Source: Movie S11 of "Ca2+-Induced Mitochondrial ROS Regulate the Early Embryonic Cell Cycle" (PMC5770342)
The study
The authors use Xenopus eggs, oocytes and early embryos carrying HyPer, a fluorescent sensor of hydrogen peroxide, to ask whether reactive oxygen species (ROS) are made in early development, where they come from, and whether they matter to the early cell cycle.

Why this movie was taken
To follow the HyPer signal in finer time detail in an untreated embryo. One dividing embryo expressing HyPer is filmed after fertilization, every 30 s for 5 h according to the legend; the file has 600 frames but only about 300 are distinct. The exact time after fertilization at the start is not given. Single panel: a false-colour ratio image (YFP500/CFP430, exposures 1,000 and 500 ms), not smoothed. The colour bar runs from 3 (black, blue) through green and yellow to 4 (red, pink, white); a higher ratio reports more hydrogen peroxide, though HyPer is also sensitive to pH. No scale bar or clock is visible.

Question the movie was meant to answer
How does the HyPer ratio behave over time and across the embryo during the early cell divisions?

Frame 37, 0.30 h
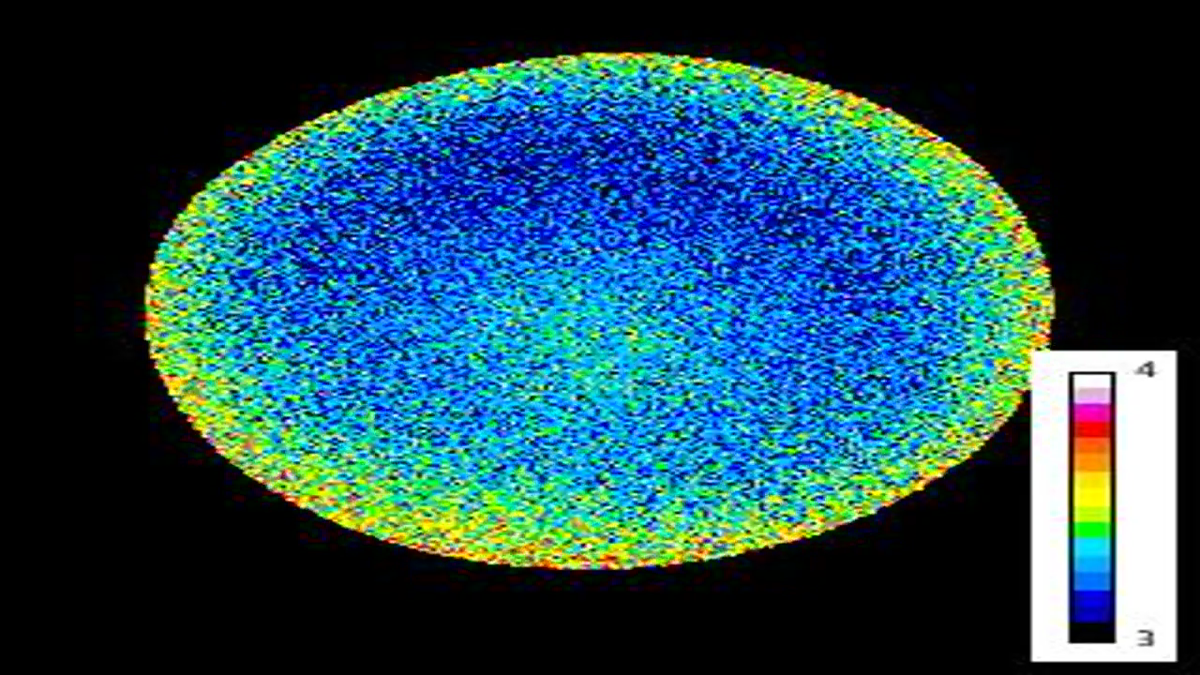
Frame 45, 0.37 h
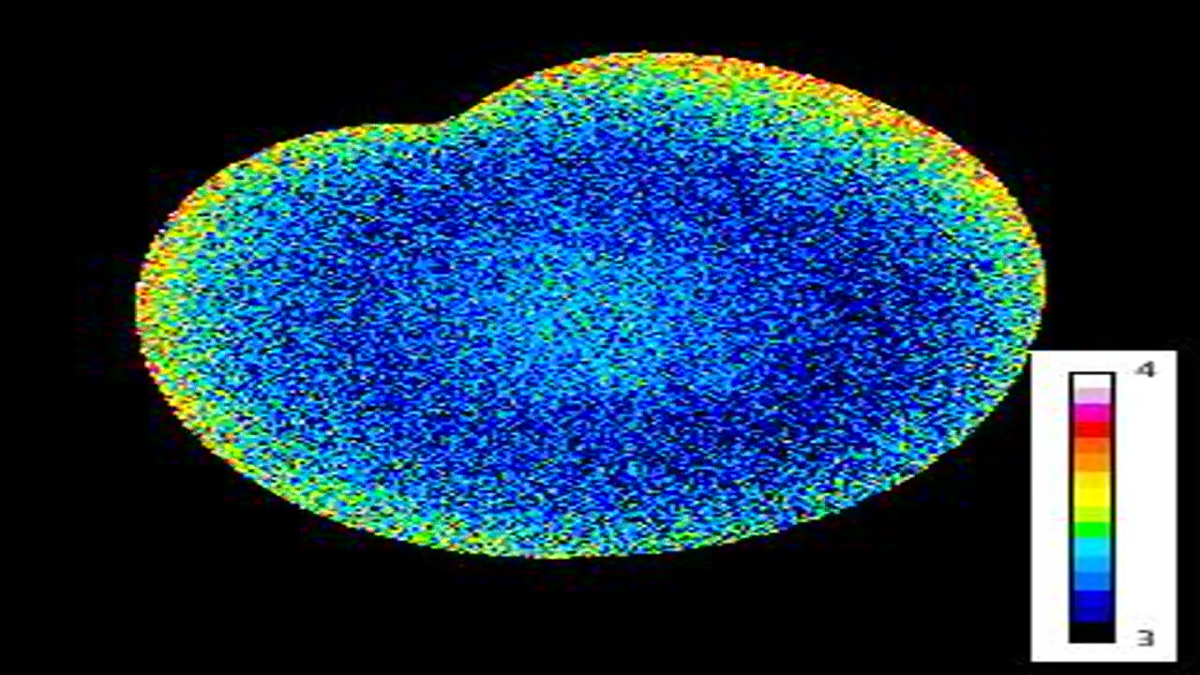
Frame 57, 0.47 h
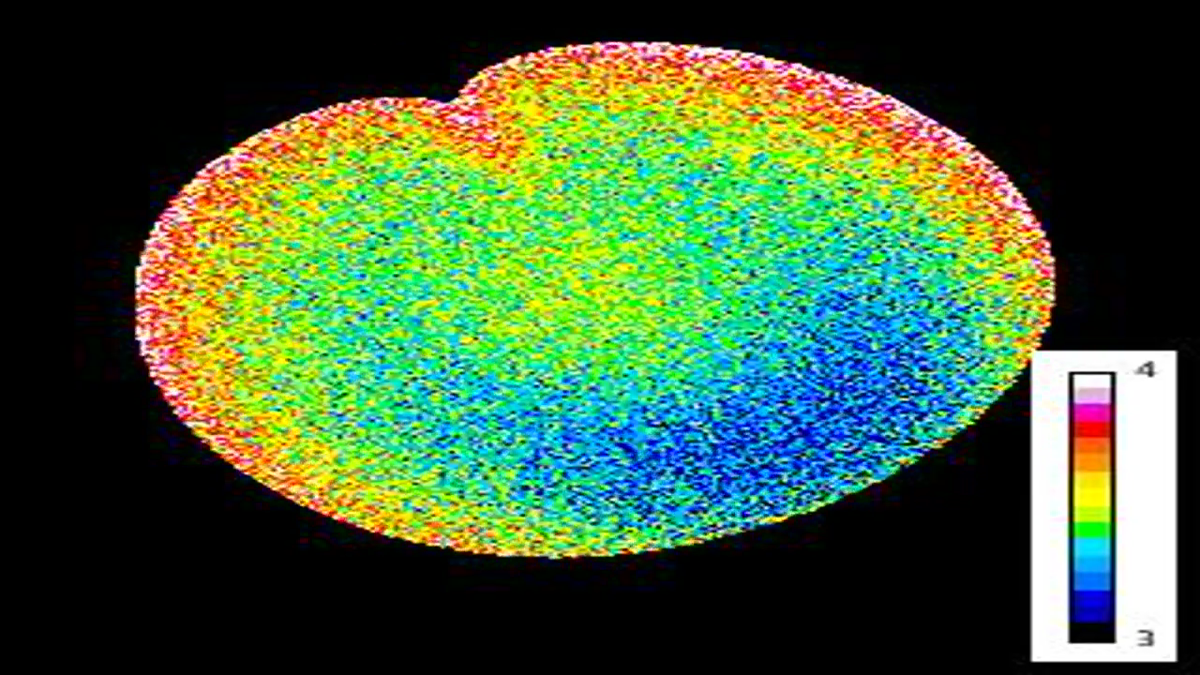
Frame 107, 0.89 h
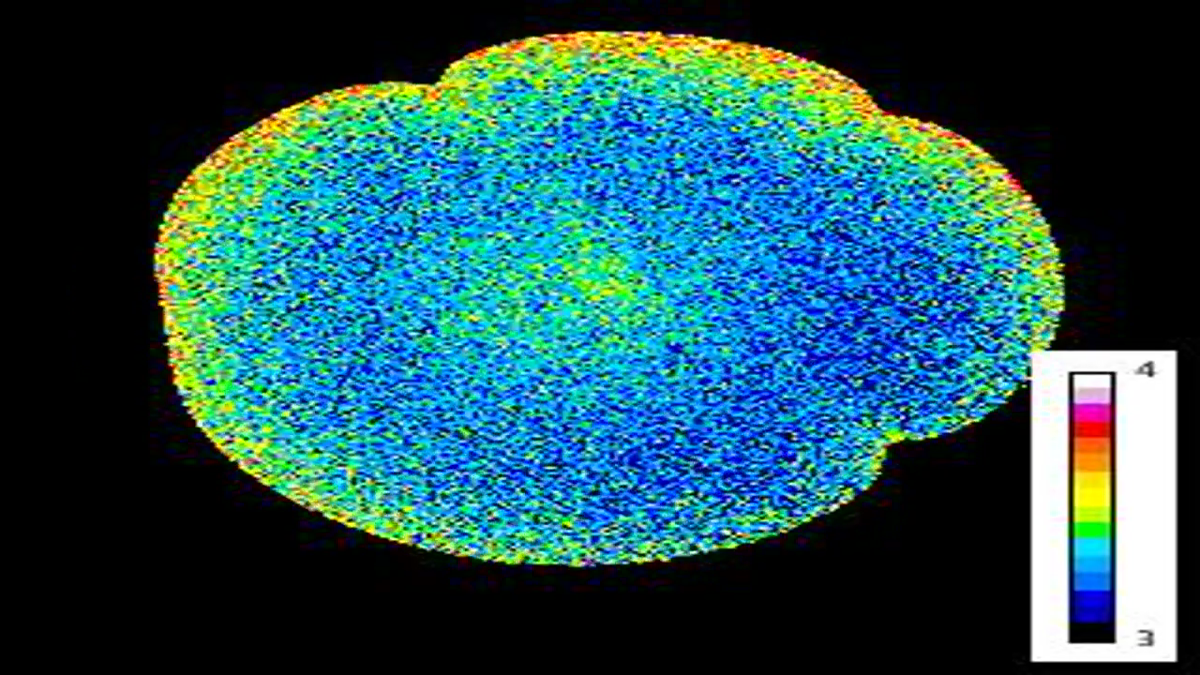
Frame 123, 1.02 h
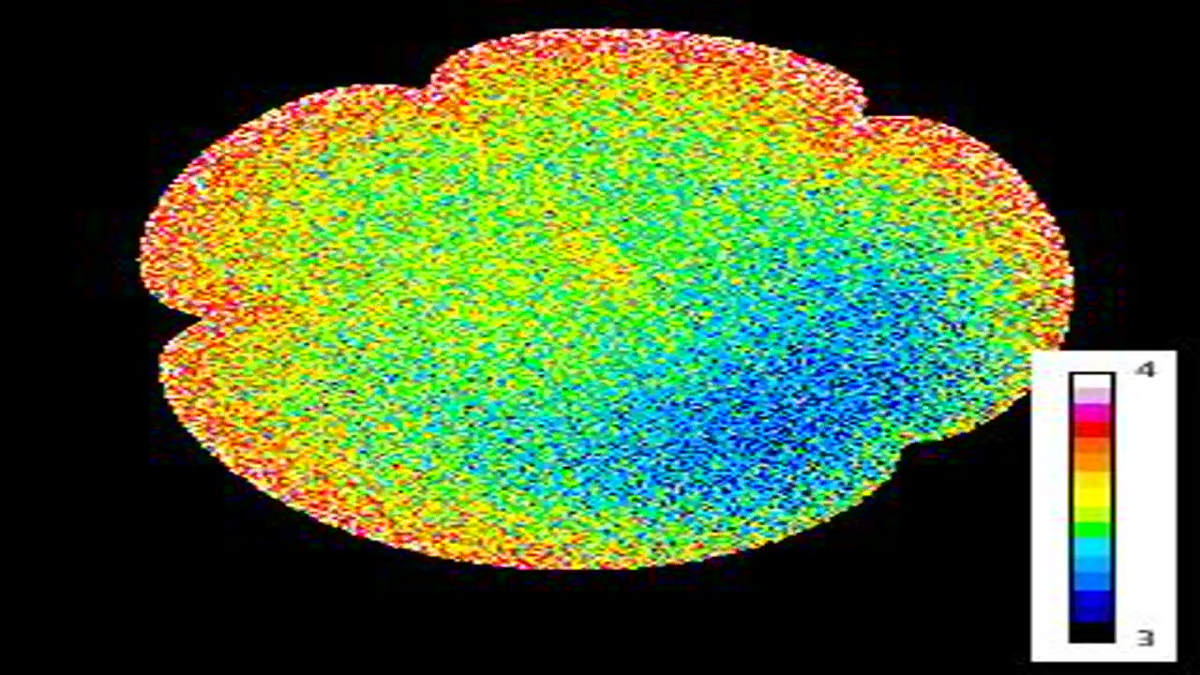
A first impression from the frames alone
HyPer lows and recoveries cross the embryo as a phase wave that survives subdivision into many cells. Seen: at 0.28 h the low state lies on the first-furrow side, and by 0.43-0.47 h it remains only in the opposite sector. The same order returns at 0.99-1.02, 1.42-1.45, 1.96-2.00, 2.42-2.47, 2.99-3.01 and 3.57 h. The wave runs first through one undivided cytoplasm and later across many membranes with a lag of similar order. Established: mitotic waves in Xenopus run animal to vegetal. Inference: a timing gradient set in the egg is partitioned into the cells, so no peroxide needs to travel between them.

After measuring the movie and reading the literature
Peroxide-sensor rhythm sweeps across dividing frog embryo
In a dividing frog embryo the half-hourly dip of a hydrogen peroxide sensor reaches one side about six minutes before the other in all nine cycles filmed, starting before the egg is cut into cells, and in that embryo it runs a few minutes ahead of the furrows, so it most likely reports the known wave of cell-division timing.

First, what is missing. No movie here isolates cells, blocks exchange between them or shows Cdk1, so the reader's claim of independent clocks cannot be tested. One test that could be run came out against a general claim: in the second embryo, Movie S10, furrow order did not follow the sensor (14 notches, r 0.21, p 0.30).

A frog egg is about a millimetre wide, and its cell cycle need not be at one stage everywhere. The reader saw the HyPer low cross the embryo in the same order each cycle. The pixels agree. After decoding the colours and correcting the stretched frame, the low arrives first at the margin of the first furrow and last on the opposite side in 9 of 9 cycles, with a lag of 5.0-8.5 min that two independent halves of the pixels reproduce within 0.5 min. All 600 frames are distinct.

The order exists before there are cells: the first fall, before the first furrow, already spreads over 6.4 min. Far-margin lag then stays at 5.0-6.5 min through seven cycles. The centre does not stay fixed: its lag grows from 3 to about 6 min over those cycles and to 12.5 min at the end. So the order survives subdivision, but the gradient is not simply frozen.

In this embryo the wave goes with division. With all angles kept, furrow order follows local trough order at four thresholds (r 0.55-0.92, n=47-19), with a median delay of 3.5-4.5 min. A looser time window gave only 0.31, p 0.07, and the 9-11 strongest notches alone are too few for significance.

In S10 the centre is later than the near margin in 7 of 7 cycles (5-7 min), but the far margin by only 0.5-4.5 min. The order therefore repeats as a mainly radial gradient, in another frame direction, which argues against fixed illumination but leaves some room for optics. A more vegetal view would explain it; that is inference.

The best explanation is that HyPer reports local cell-cycle state, and that this state is metachronous along the egg axis, as the nearest opened paper says was shown in Xenopus. Cause is untested. Coupled cells would fit the steady lag too, and pH is only weakly excluded, since the SypHer traces in Figure 7G are noisy and not mapped in space.

The paper reports and plots the oscillation in time; I found no description of the wave in its text, Figures 1 and 7, or the supplements searched. Searches found no earlier HyPer wave in a cleaving embryo. What is new is the reporter, in two embryos: a new case of a known kind.

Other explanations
1. Coupled blastomeres or a relayed wave: about 12%. For: a steady far-margin lag is also what coupling gives. Against: high apparent speed; no jump in lag on cellularisation; late divergence of the interior.
2. Peroxide carrying phase between cells: about 3%; not excluded by any test here.
3. Optics or geometry: about 10%, most for the radial part. For: S10 is mainly radial, amplitude differs between centre and margin, widefield blur, shape change at cleavage. Against: ratio imaging, different direction in the two embryos, a cross-embryo lag in 9 of 9 cycles.
4. pH giving the same wave (a separate question about what HyPer reports): about 20%. Against: no clear SypHer oscillation in Figure 7G. For: those traces are noisy, come from nuclear-transplant embryos where HyPer itself is irregular, and have no spatial map.
5. Repeated frames or noise: under 1% (halves agree).

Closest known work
Nearest opened: PMC5636809, Cdk1 gradient and surface contraction waves in starfish oocytes; it states that metachronicity of the cell cycle was shown in Xenopus and linked to contraction waves, citing Rankin and Kirschner 1997 (title: surface contraction waves 'reflect the metachronous cell-cycle state of the cytoplasm'; not opened). Same: spatial phase gradient in undivided cytoplasm. Left as new: the same kind of order in a HyPer ratio, followed from the uncleaved egg through cleavage in one embryo.
PMC5770342 (source, opened): same movies and oscillation, no spatial phase.
PMC7314552 (opened): mitotic waves in Xenopus extract, about 20 um/min; cites Chang and Ferrell 2013 and Anderson 2017 on division waves in X. laevis embryos (neither opened). No redox signal.
PMC3921120 (opened): 85 min first and about 30 min later cycles; no redox map.
PMC3136431 (opened): model of synchrony by the Ca2+ wave; theory.
PMC7755385, PMC11237086: seen in searches, not opened.
Searches for redox, metabolic and blastomere waves found no HyPer wave in a cleaving embryo.

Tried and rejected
Furrow-trough link in S10: not found (n=14, r 0.21, p 0.30; 2-3 notches at higher thresholds). The main-movie link was first strong only after a sector and weak notches were left out; rerun with all angles kept it holds, weaker, at four thresholds, still within a time window around each trough. 'Lag constant everywhere': rejected, the centre lag grows. Near and far zones were chosen along the axis found in the lag map. Repeated frames: none. Fixed illumination direction: rejected, +59 and -32 deg. Phase steps at cell borders: not tested, borders are blurred. First decoding run gave no output and was replaced.

